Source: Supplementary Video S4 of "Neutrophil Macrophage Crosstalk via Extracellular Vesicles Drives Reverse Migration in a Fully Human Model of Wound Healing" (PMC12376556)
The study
The authors build a human injury model on a chip: a lumen lined with human endothelial cells (HUVEC) in collagen gel, next to a spheroid of human dermal fibroblasts that is either heat-killed (sterile injury) or infected with bacteria (non-sterile injury). They test how EVs from M1 (pro-inflammatory) or M2 (anti-inflammatory) macrophages affect primary human neutrophils.

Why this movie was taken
It is the M1-EV condition of the non-sterile injury model, to be compared with untreated and M2-EV-treated neutrophils. Neutrophils pre-treated with M1-EVs were loaded into the lumen. They are unstained and seen in brightfield; green is GFP-tagged Staphylococcus aureus, used to infect the spheroid. Single panel. The printed clock runs from 00:00 to 01:37 h:min over 98 frames, about 1 min per frame, although the caption states 3 min. Scale bar 50 µm (red).

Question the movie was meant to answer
How do M1-EV-treated neutrophils behave over time around a bacteria-infected injury site?

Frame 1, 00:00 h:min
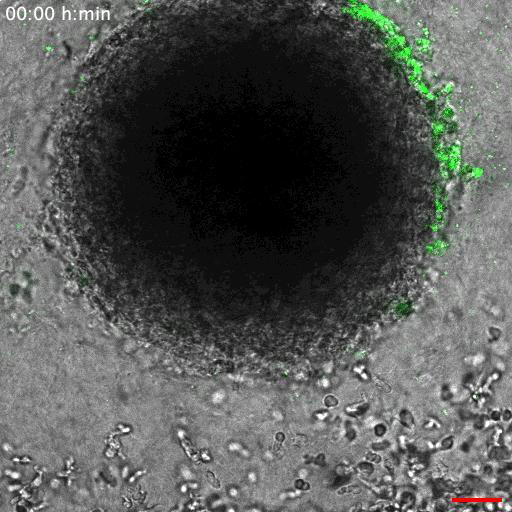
The infected wound here is a spheroid of human dermal fibroblasts, nearly 400 µm across and too thick to pass brightfield light, embedded in collagen. GFP-tagged *S. aureus* coats one flank in a dense crust, with smaller clusters and specks elsewhere on the rim and in the nearby gel; bacteria deeper inside could be hidden by the opaque tissue.

The unstained cells in the gel are mostly primary human neutrophils, which were loaded into the endothelial lumen, probably just beyond the crowded edge of the field. Neutrophils normally leave a vessel by crossing endothelium, then crawl through matrix by actin-driven protrusion and rear contraction. Bacterial formyl peptides, complement fragments and host chemokines such as IL-8 guide them toward infection, where they can engulf bacteria, degranulate or release NETs. The experiment asks how prior exposure to M1-macrophage EVs shapes this behaviour.

Recruitment is already under way when the clock starts. Neutrophils are most crowded farthest from the spheroid and thin out toward it, with a few at or near its margin. Some are round, while others are elongated or irregular, as expected of crawling cells, though a still frame cannot prove movement. The heaviest bacterial crust has no obvious neutrophil crowd around it yet.

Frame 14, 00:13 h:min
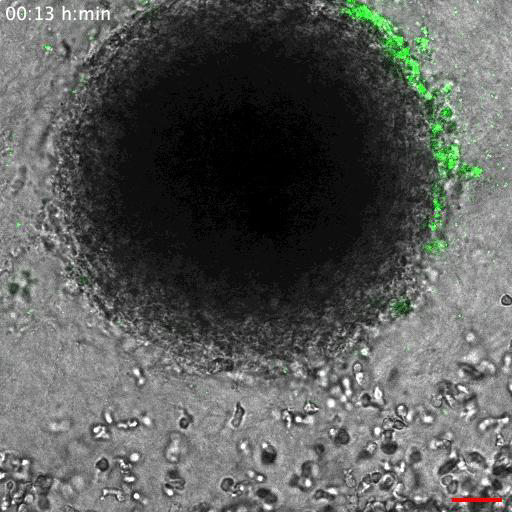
The M1-EV-treated neutrophils are actively crawling, as their mixed shapes suggested. They change outline and position within a couple of minutes, while the spheroid and bacterial crust stay put, which argues against bulk drift of the gel. Cells also sharpen and blur as they move through its depth, so most can't be followed individually.

The population is advancing but not marching in a straight line. More neutrophils now occupy the formerly sparse gel below the spheroid, and a loose group has built up just outside its nearest margin. One likely trackable cell, leading the flank nearer the crust, covers about 35 µm net in 13 minutes, mostly in the first few. It alternates between elongated and rounded forms and moves alongside the spheroid rather than straight to it.

Chemoattractants from bacteria or damaged fibroblasts probably bias this crawling, although spread from the crowded source could contribute. The *S. aureus* crust is essentially unchanged, with no visible clearance or neutrophil crowd around it.

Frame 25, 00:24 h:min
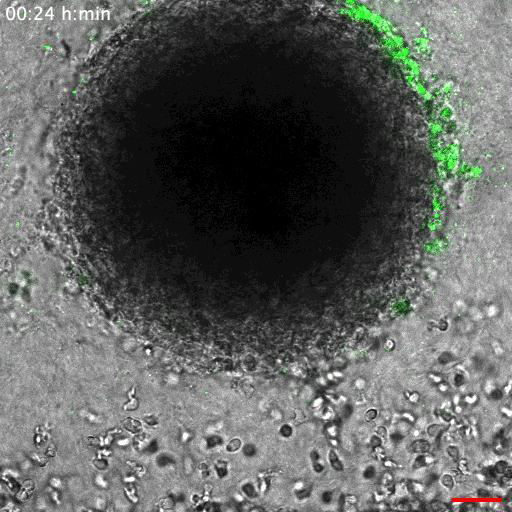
The M1-EV-treated neutrophils are pushing their front up the flank that leads to the bacterial crust. Several, some out of focus, now occupy gel that was nearly empty, around the small *S. aureus* cluster near the crust's lower end. One probable single cell crosses about 45 µm in the last six minutes, ending some 40 µm from that cluster; about 7 µm/min is plausible for neutrophils crawling through collagen. The earlier lead cell goes further, climbing about 80 µm alongside the flank, level with the lower crust, until it reaches the edge of the field at 00:23. It passes the spheroid rather than turning in to it.

Not every cell keeps moving: another seems to linger at the spheroid margin for several minutes. Neutrophils also bunch more tightly just outside the nearest edge. In other wounds, LTB4 relay draws neutrophils into swarms, but this bunching is brief and could be chance crowding.

The uneven advance fits a chemoattractant bias, though not proof of one. The GFP signal shows no evident clearance, and no neutrophil visibly engages the crust.

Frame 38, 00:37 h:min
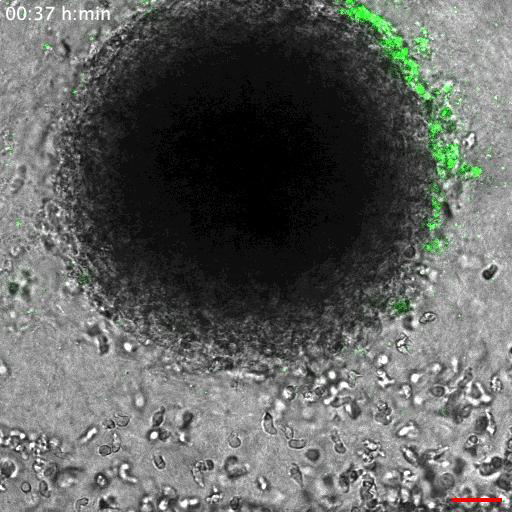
The M1-EV-treated neutrophils have now reached the heavy *S. aureus* crust. By 00:30 a cell appears in the gel beside the crust's outward spur, and by 00:35-00:37 an irregular cell sits within about 15 µm of its outer face. Lower down, a blurred elongated body, probably one neutrophil, covers roughly 65 µm in seven minutes and ends alongside the crust, near 9 µm/min. That inward path strengthens the case for chemotaxis toward bacterial or host cues.

Recruitment remains uneven. One cell lingers about 50 µm short of the crust from 00:33, changing shape but hardly advancing. Others come right beside the small bacterial cluster, then change position within minutes, so they may be probing rather than settling. A few also reach the opposite, bacteria-poor flank, which suggests that fibroblast signals or random spread contribute.

The bunch at the nearest margin loosens rather than growing into a swarm. The GFP signal is essentially unchanged, so contact is plausible, but uptake or killing is not shown.

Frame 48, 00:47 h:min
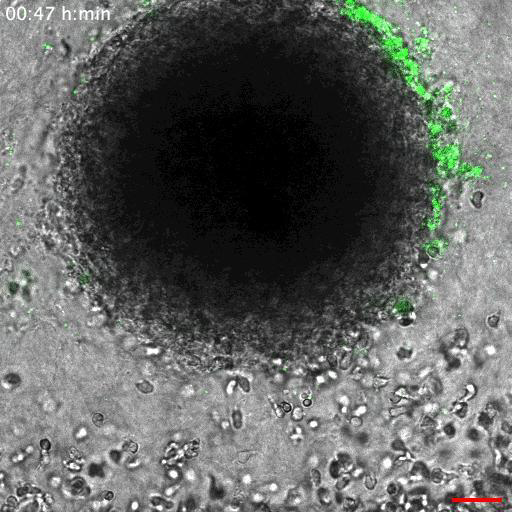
The M1-EV-treated neutrophils are now making close but mostly brief contact with bacteria on the crust-bearing flank. Around 00:39-00:41 several bunch about 25-40 µm from the small *S. aureus* cluster. One is right beside the cluster at 00:42, but the bunch has dispersed by 00:44 and a cell is again at its edge by 00:47. This supports probing rather than settling; it may be a different cell, and a lasting swarm would have kept growing.

At the crust's lower end, contact starts earlier: a crescent-shaped cell presses against the underside of the lowest GFP patch at 00:39-00:40, a dark one overlaps its edge at 00:42-00:43, and from 00:46 a rounded neutrophil lies within it, rimmed by GFP. Uptake is possible, but a cell above or below the bacteria would look the same.

The cell that had stalled short of the crust probably resumes crawling, covering about 75 µm net with a pause and sidestep, ending some 25 µm below the outward spur. The irregular cell seen beside the crust at 00:37 is no longer there. GFP shows no clear loss, so bacterial killing remains unshown.

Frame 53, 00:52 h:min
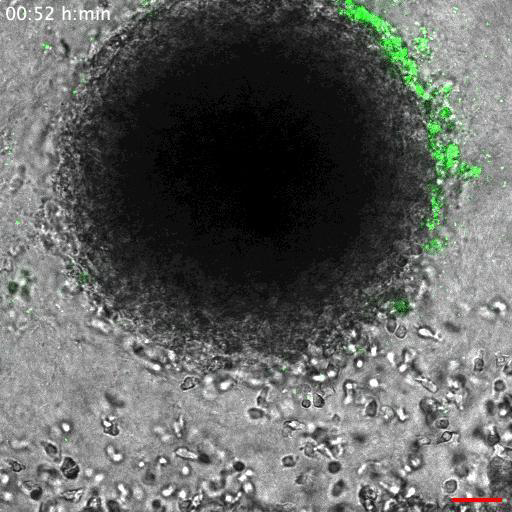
The M1-EV-treated neutrophils keep sampling bacterial sites and leaving. The rounded cell overlapping the crust's lower GFP patch stays until about 00:49 and is gone by 00:52, while the patch remains; if it took up *S. aureus*, it removed too little to see. The cell beneath the outward spur crawls up to it, with its tip at the GFP by 00:48 and a thin edge still against the spur's base at 00:49, then is lost by 00:50. It has probably reached the bacteria and slid under or among them, though a change of depth would look the same.

Visits continue at the small bacterial cluster. The cell beside it at 00:47 probably shifts off its edge, others work inward from 00:49, and by 00:51-00:52 two rounded neutrophils sit together about 20-25 µm from its centre. Local attractants could be drawing replacements, but a pair is not a swarm.

Neutrophils also advance on the bacteria-poor side: one probable single cell moves about 30 µm toward the spheroid in two minutes, and elongated cells now line that margin. Such fast approach away from the crust strengthens the case that fibroblast-derived cues, or bacteria hidden inside, attract them too.

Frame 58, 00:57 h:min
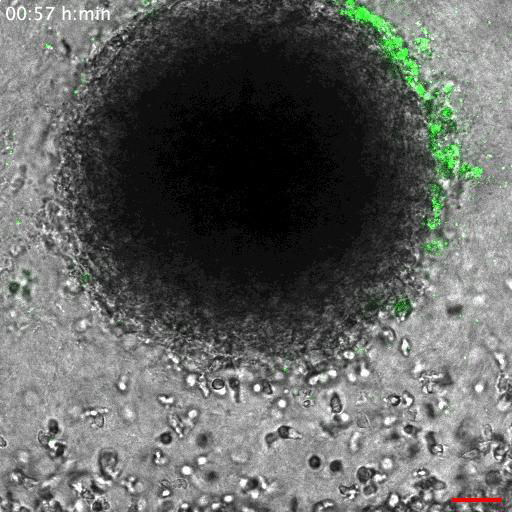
The M1-EV-treated neutrophils now probably reach into the thick part of the crust. At 00:53 a bright-edged body appears in a gap among the *S. aureus* clumps just above the outward spur. It shows as a ring roughly 10 µm across at 00:54-00:55 and is no longer clear by 00:57. It may be the cell last seen against the spur at 00:49, crawling between the clumps or over them. Their GFP persists.

Near the small cluster the pair breaks up, the neighbouring elongated cell closes in by 00:53, and at 00:57 two cells, possibly newcomers, lie about 25-40 µm out. Farther out, neutrophils crowd into a chain roughly 60 µm long at 00:55. It strings out at 00:56 and leaves a group about 30 µm across at 00:57. An LTB4 relay could have started it, but a self-sustaining signal should have kept adding cells; crossing paths would also explain it.

The elongated cells at the bacteria-poor margin thin out. In the gel on that side, a GFP speck first evident at 00:51 shifts about 15 µm from 00:53 to 00:55, onto a dark neutrophil. *S. aureus* lacks flagella (PMC9849799), so neutrophils probably moved it, inside a cell, stuck to one, or pushed.

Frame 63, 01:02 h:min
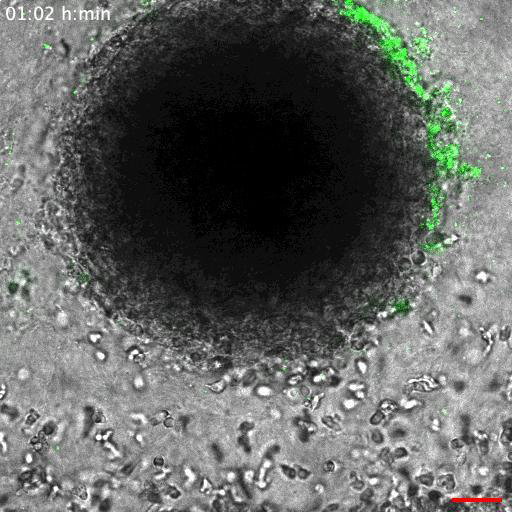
The M1-EV-treated neutrophils make their strongest contact yet with the crust's lower end. Several work along the spheroid margin just below it from 00:59. By 01:02 one overlaps the lowest *S. aureus* patch while two rounded cells sit just below, probably following shared local cues. The patch's GFP narrows to a strip beneath the overlapping cell and dips only about 10%; the neutrophil could be displacing, engulfing or simply masking bacteria, so this is not yet clearance.

Cells keep calling at the small cluster: a close pair at 00:58, then one or two at its edge, and by 01:02 an elongated body against its inner side.

Out in the gel, the group left from the 00:55 chain keeps its place through 01:02, roughly 35-40 µm across, with shifting outlines. A local signal or adhesive focus could retain or replace its members. But patches of neighbouring gel are about as crowded over the same minutes, so chance crowding fits as well as a small, non-expanding swarm.

A few neutrophils also reappear near the bacteria-poor margin, renewing that approach.

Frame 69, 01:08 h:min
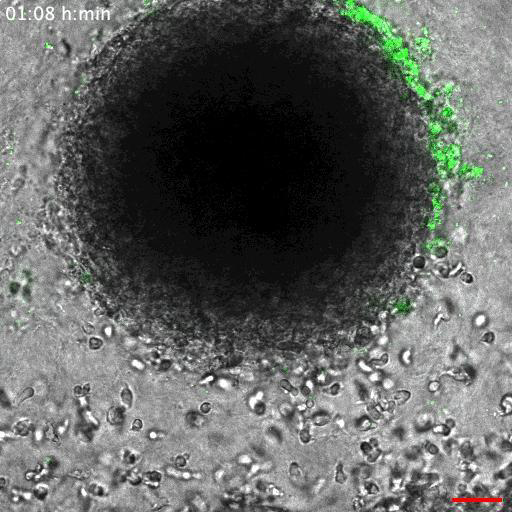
The M1-EV-treated neutrophils are concentrating at the crust's lower end, their most sustained contact so far. A loose group gathers in the gel just below it by 01:06. By 01:08 several cells form a short chain leading to the margin, as converging on a shared cue would produce. One rounded neutrophil stays at the lowest *S. aureus* patch from 01:06, and another holds at the margin beside it through most of the interval, although look-alike cells could have swapped places. Rounding and stopping fit arrest for phagocytosis, but adhesion or a pause would look the same.

The patch that had narrowed to a strip at 01:02 is broader again, so masking by the overlapping cell now explains that change better than uptake.

The small bacterial cluster keeps its GFP, and a pair at its edge at 01:03 has moved away by 01:04. The group farther out also loosens and shifts outward, leaving one round cell nearly still from 01:04, which weakens the small-swarm idea.

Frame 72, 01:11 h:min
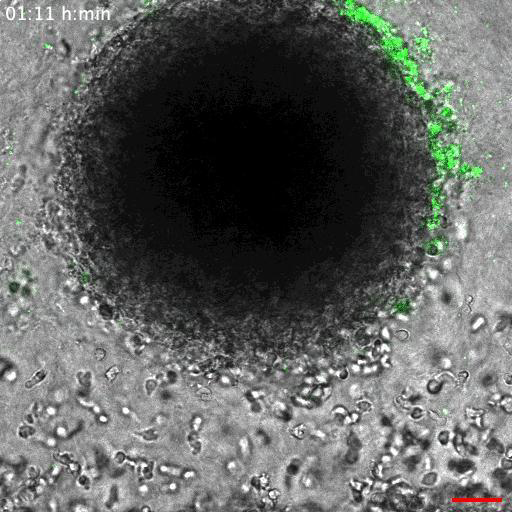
The M1-EV-treated neutrophils now shift their crowding inward, onto the spheroid margin. A knot of several cells, about 30 µm across, packs against the rim between the small *S. aureus* cluster and the nearest margin by 01:10, and reaches roughly 45 µm by 01:11. A second group of similar size forms at the nearest margin by 01:10 and holds. The loose cells farther out rearrange, so some probably fed these groups. Shared tissue or bacterial cues, adhesion to the rim, or an LTB4 relay could explain this; two minutes is too short to call it a swarm.

At the crust's lower end, the chain breaks up by 01:09, so that build-up was brief. Neutrophils still turn over there: an elongated cell lies along the margin, then a rounded one sits within the lowest patch at 01:11, ringed by GFP. It may be binding or engulfing bacteria, or simply overlapping them. The crust and small cluster keep their GFP, leaving killing unshown.

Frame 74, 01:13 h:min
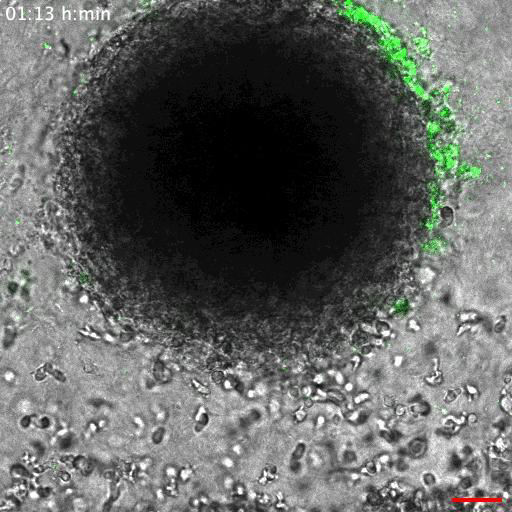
The M1-EV-treated neutrophils keep turning over at the infected rim. The knot between the small *S. aureus* cluster and the nearest margin thins by 01:12, when several cells string out toward the cluster. By 01:13 a smaller group packs against the rim just short of it. Shared attractants or adhesion may hold a changing set of cells there. The second group, at the nearest margin, opens into looser, elongated cells, so neither group has become a growing swarm.

At the crust's lower end, the cell ringed by GFP has left by 01:12. A similar cell lies about 20 µm farther along the margin, possibly the same one, but is not evident at 01:13. The patch fills in again, so the ring was more likely masking or brief displacement than uptake. By 01:13 a rounded neutrophil has come into view against the crust's outer face, within about 10-15 µm of the bacteria. Contact is plausible there, but the persistent GFP still shows no clearance.

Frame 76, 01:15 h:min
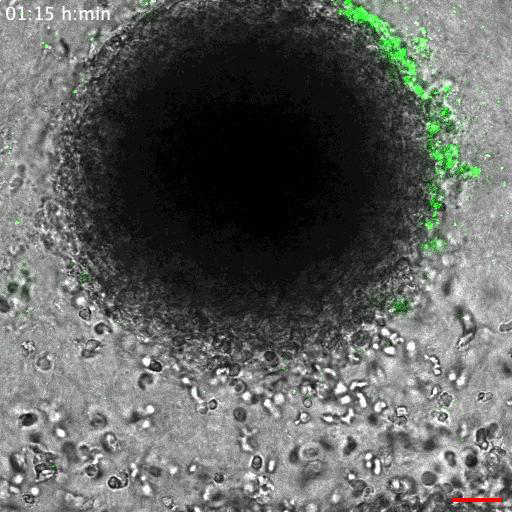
The M1-EV-treated neutrophils produce one notable contact with the crust. The rounded cell at its outer face narrows at 01:14, and by 01:15 only a small dark body remains, about 10 µm along the crust toward the spur, its inner side overlapping the *S. aureus* layer. GFP beside it is roughly 10-15% brighter. The cell is probably tucking under or into the bacterial layer, a position that would favour phagocytosis, though it may instead be changing depth, and the local GFP change could be displaced bacteria or a display effect over a dark cell. This makes the contact suggested at 01:13 more likely, but not uptake.

Along the rim toward the small cluster, the group stays loose: several cells regroup about 40 µm short of it, while the one nearest the cluster backs off. In the gel below, another crowd keeps rearranging without a growing swarm.

Several rounded or curved neutrophils again sit near the bacteria-poor margin. Farther out there, the mobile GFP speck now lies about 30 µm from where it was at 00:53 and sits over a dark neutrophil in a crowd. It is the best uptake candidate so far, since these bacteria have travelled, but attachment or pushing would also move them. GFP persists overall, so killing is still unshown.

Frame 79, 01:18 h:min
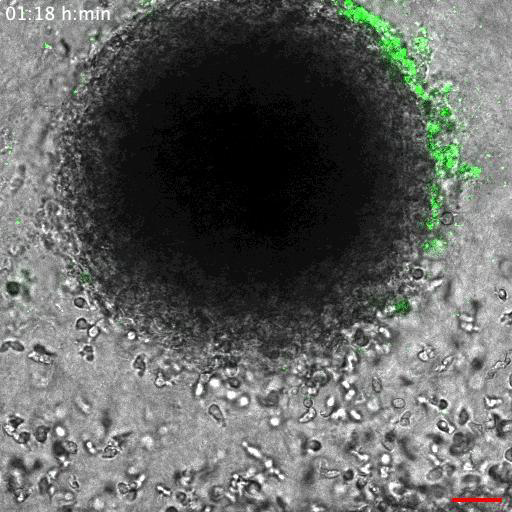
The M1-EV-treated neutrophils keep reaching bacteria without visibly clearing them. The small dark body tucked against the crust remains at 01:16, swells out from the crust's edge at 01:17, and by 01:18 is a complete rounded cell with its centre only about 10-12 µm from the crust's midline. Seen every minute, it is probably one neutrophil backing out. The local GFP brightening ends as it withdraws, so masking or brief displacement fits better than lasting uptake of many bacteria.

Below the crust's lower end, a rounded cell and an elongated neighbour appear at the margin by 01:17 and stay through 01:18, some 25 µm from the lowest patch. The small *S. aureus* cluster gets another brief visit, with a cell within 20 µm at 01:16 that is not evident there a minute later. In the gel below, the crowd loosens and rearranges, which again argues against a self-amplifying swarm.

Several neutrophils also line up near the bacteria-poor margin, so attraction there persists despite turnover. Farther out, a dark rounded neutrophil probably covers, from 01:17, one of the faintly GFP-bearing bodies that have stood there since the start.

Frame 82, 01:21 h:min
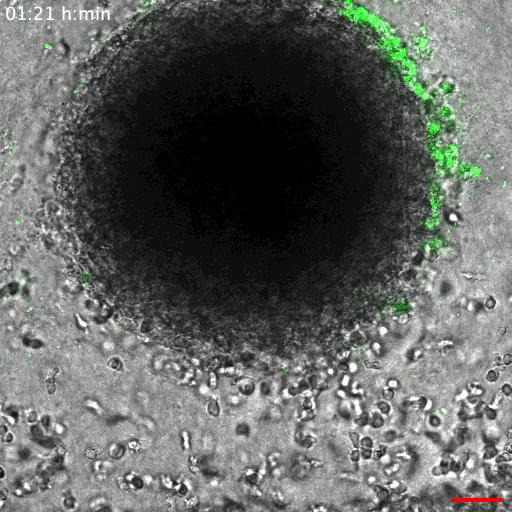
The M1-EV-treated neutrophils now extend their contacts farther along the crust. Rounded cells are evident by its outer *S. aureus* clumps above the spur at 01:19-01:20, and by 01:21 dark cell bodies lie among those clumps. One overlaps the GFP of an outer clump, which is darker and more compact than at 01:18. This is a candidate for phagocytosis, but masking or a change of focus could produce it, as happened before.

The rounded cell that withdrew from the lower crust holds its place within about 20 µm through 01:21, changing only its optical appearance, so it looks arrested rather than passing by. At the crust's lower end, a cell, possibly the one waiting at the margin since 01:17, lies about 15 µm closer, just under the lowest patch.

In the gel, four rounded cells touch by 01:21, too briefly to call a swarm. Two press against the bacteria-poor rim. Farther out on that side, the dark neutrophil still lies over the GFP-bearing body, joined by a neighbour, as cells lingering at a bacterial target would be; overlap alone is not uptake. Most GFP persists, so killing remains unshown.

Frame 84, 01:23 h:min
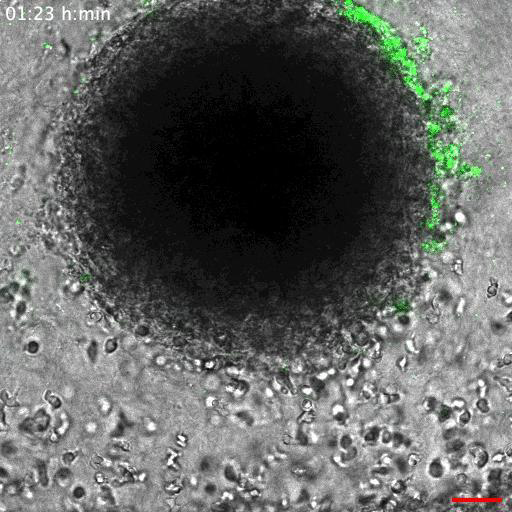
The M1-EV-treated neutrophils keep exchanging contacts with *S. aureus*, and one new candidate for uptake appears away from the spheroid. Among the cells out in the gel, a small GFP speck stays in place through 01:22, and by 01:23 a dark cell body covers it, with dim GFP spread across the cell. The cell may have engulfed these bacteria, or it may only overlap them; the GFP would have to travel with the cell to show uptake.

At the outer crust, the clump that looked dark and compact at 01:21 is brighter and granular again, which weakens that phagocytosis candidate. The rounded clump below it keeps its GFP.

Below the crust, a probable single elongated cell crawls about 17 µm toward it in two minutes, while a rounded neighbour becomes irregular and also advances. Another rounded neutrophil now lies directly beneath the small cluster. The four touching cells in the gel separate by 01:22, so they were not building a swarm.

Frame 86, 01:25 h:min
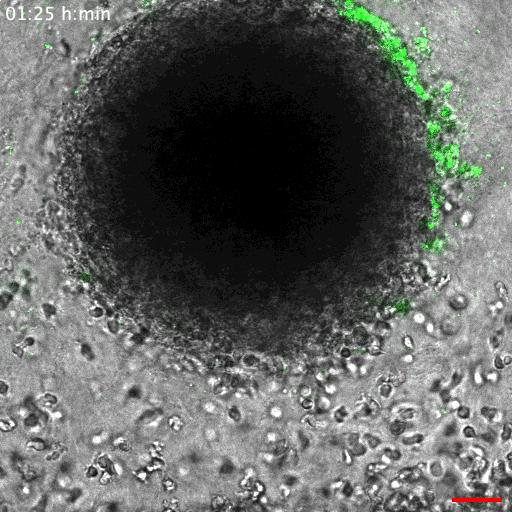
The M1-EV-treated neutrophils keep moving from contact to contact, and the uptake candidate in the gel at 01:23 now looks unlikely. The dark cell over the *S. aureus* speck is gone from it by 01:24, and the faint GFP stays where it was through 01:25. Had that cell engulfed those bacteria, their GFP should have travelled with it, so it probably only overlapped them, though uptake of a few would be invisible.

Below the crust's lower end, a rounded cell and an elongated neighbour meet at the margin at 01:24; by 01:25 several irregular cells crowd there, about 30 µm from the lowest patch. Shared cues or adhesion to the tissue could gather them. The cell beneath the small cluster leaves by 01:25, when two rounded ones lie 20-35 µm out. The bright cell beside the lower crust stays nearly put, consistent with arrest, and a second bright cell now lies next to it, perhaps held by the same cue.

On the bacteria-poor side, a probable single neutrophil moves nearly 20 µm to the rim, so attraction there continues. The crust and cluster keep their GFP, leaving killing unshown.

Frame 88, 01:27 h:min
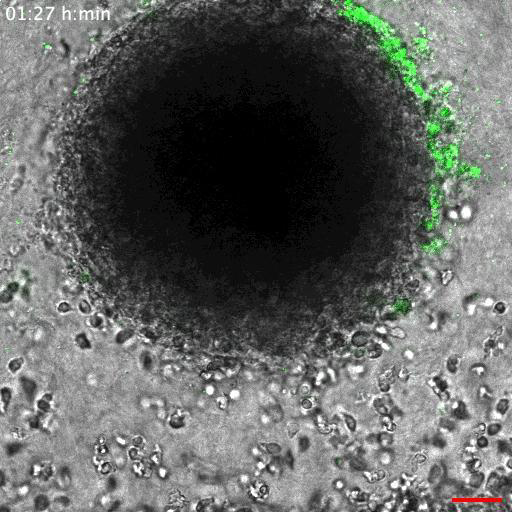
The M1-EV-treated neutrophils again disperse from the infected margin about as fast as they gather. The crowd below the crust thins by 01:26, and by 01:27 one irregular cell stands out there, still about 30 µm from the lowest *S. aureus* patch. Beside the lower crust, the bright, apparently arrested cell and its bright neighbour both stay put through 01:27. They could be held by the same local cue, though neither visibly engages bacteria.

At the small cluster, a bright cell touches the outer edge at 01:26 but is not evident there a minute later. A probable single neighbour changes from irregular to curved to elongated and ends nearly 30 µm away, active crawling without engagement.

In the gel, two groups link into a chain roughly 60 µm long at 01:26, then separate, so no growing swarm follows. More rounded cells line the bacteria-poor rim, where crowding is now the highest since the early minutes, so cells are accumulating there despite turnover. GFP persists at the crust and cluster, and the gel speck covered at 01:23 still hasn't travelled with any cell, so killing remains unshown and that uptake unsupported.

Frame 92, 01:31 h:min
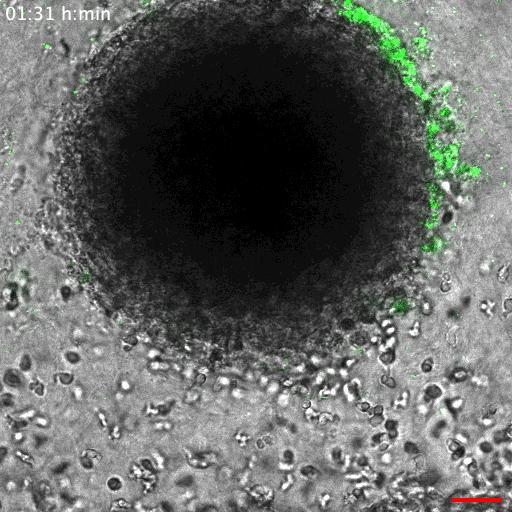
The M1-EV-treated neutrophils make their closest contact yet with the small *S. aureus* cluster. At 01:29 a cell outline encloses its GFP, as a neutrophil spread over the bacteria or starting to engulf them would look. The outline is gone a minute later while the GFP remains in place, so brief overlap fits better than uptake.

Recruitment around it is more sustained: one rounded cell, probably the same one, stays about 25-30 µm out from 01:28-01:29 onward. A bunch also holds on the rim just below, then rearranges by 01:31 into a chain nearly 60 µm long pointing outward. Local attractants or adhesion could retain these cells, but rearrangement without clear growth is not a swarm.

Beside the lower crust, the apparently arrested pair moves again: at 01:28 the two bright bodies part, one shifting about 15 µm toward the spur. By 01:30-01:31 a bright cell lies just under the spur and a dark rounded one against the bacteria lower down, so arrest was probably temporary, unless newcomers replaced the pair. The bacteria-poor rim line thins somewhat. GFP persists, leaving killing unshown.

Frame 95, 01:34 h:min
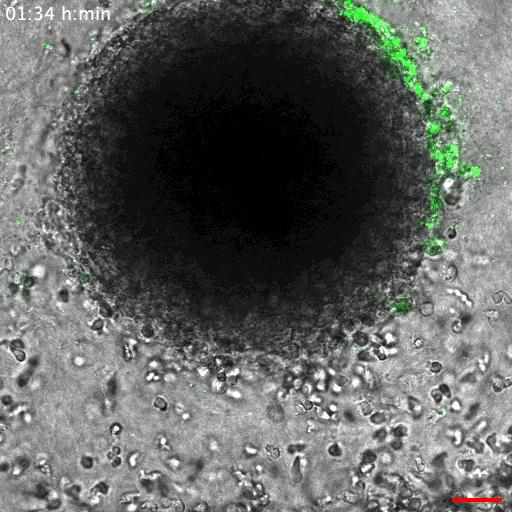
The M1-EV-treated neutrophils are gathering again at the infected rim, with mixed persistence. The chain that pointed outward below the small *S. aureus* cluster breaks up by 01:32. By 01:33-01:34 a compact group about 40 µm across sits at the margin, some 45 µm from the cluster, probably including some of its members. The rounded cell 25 µm from the cluster holds its place throughout, so it looks arrested by adhesion or local cues, without engaging bacteria. The bright cell just under the spur also holds, with a dark body beside it by 01:33.

At the crust's lower end, a cell advances about 10 µm toward the lowest patch between 01:32 and 01:33. By 01:34 it is no longer separate, and the patch shows a pale outline around its GFP; contact or early uptake is possible, but earlier overlaps like this reversed. Another rounded cell waits about 20 µm away.

On the bacteria-poor side, neutrophils cluster over the faintly GFP-bearing bodies out in the gel. That GFP has been there since the start and does not increase, so they have probably reached an existing bacterial deposit; uptake is possible but not shown. Crust and cluster GFP persist, so killing remains unshown.

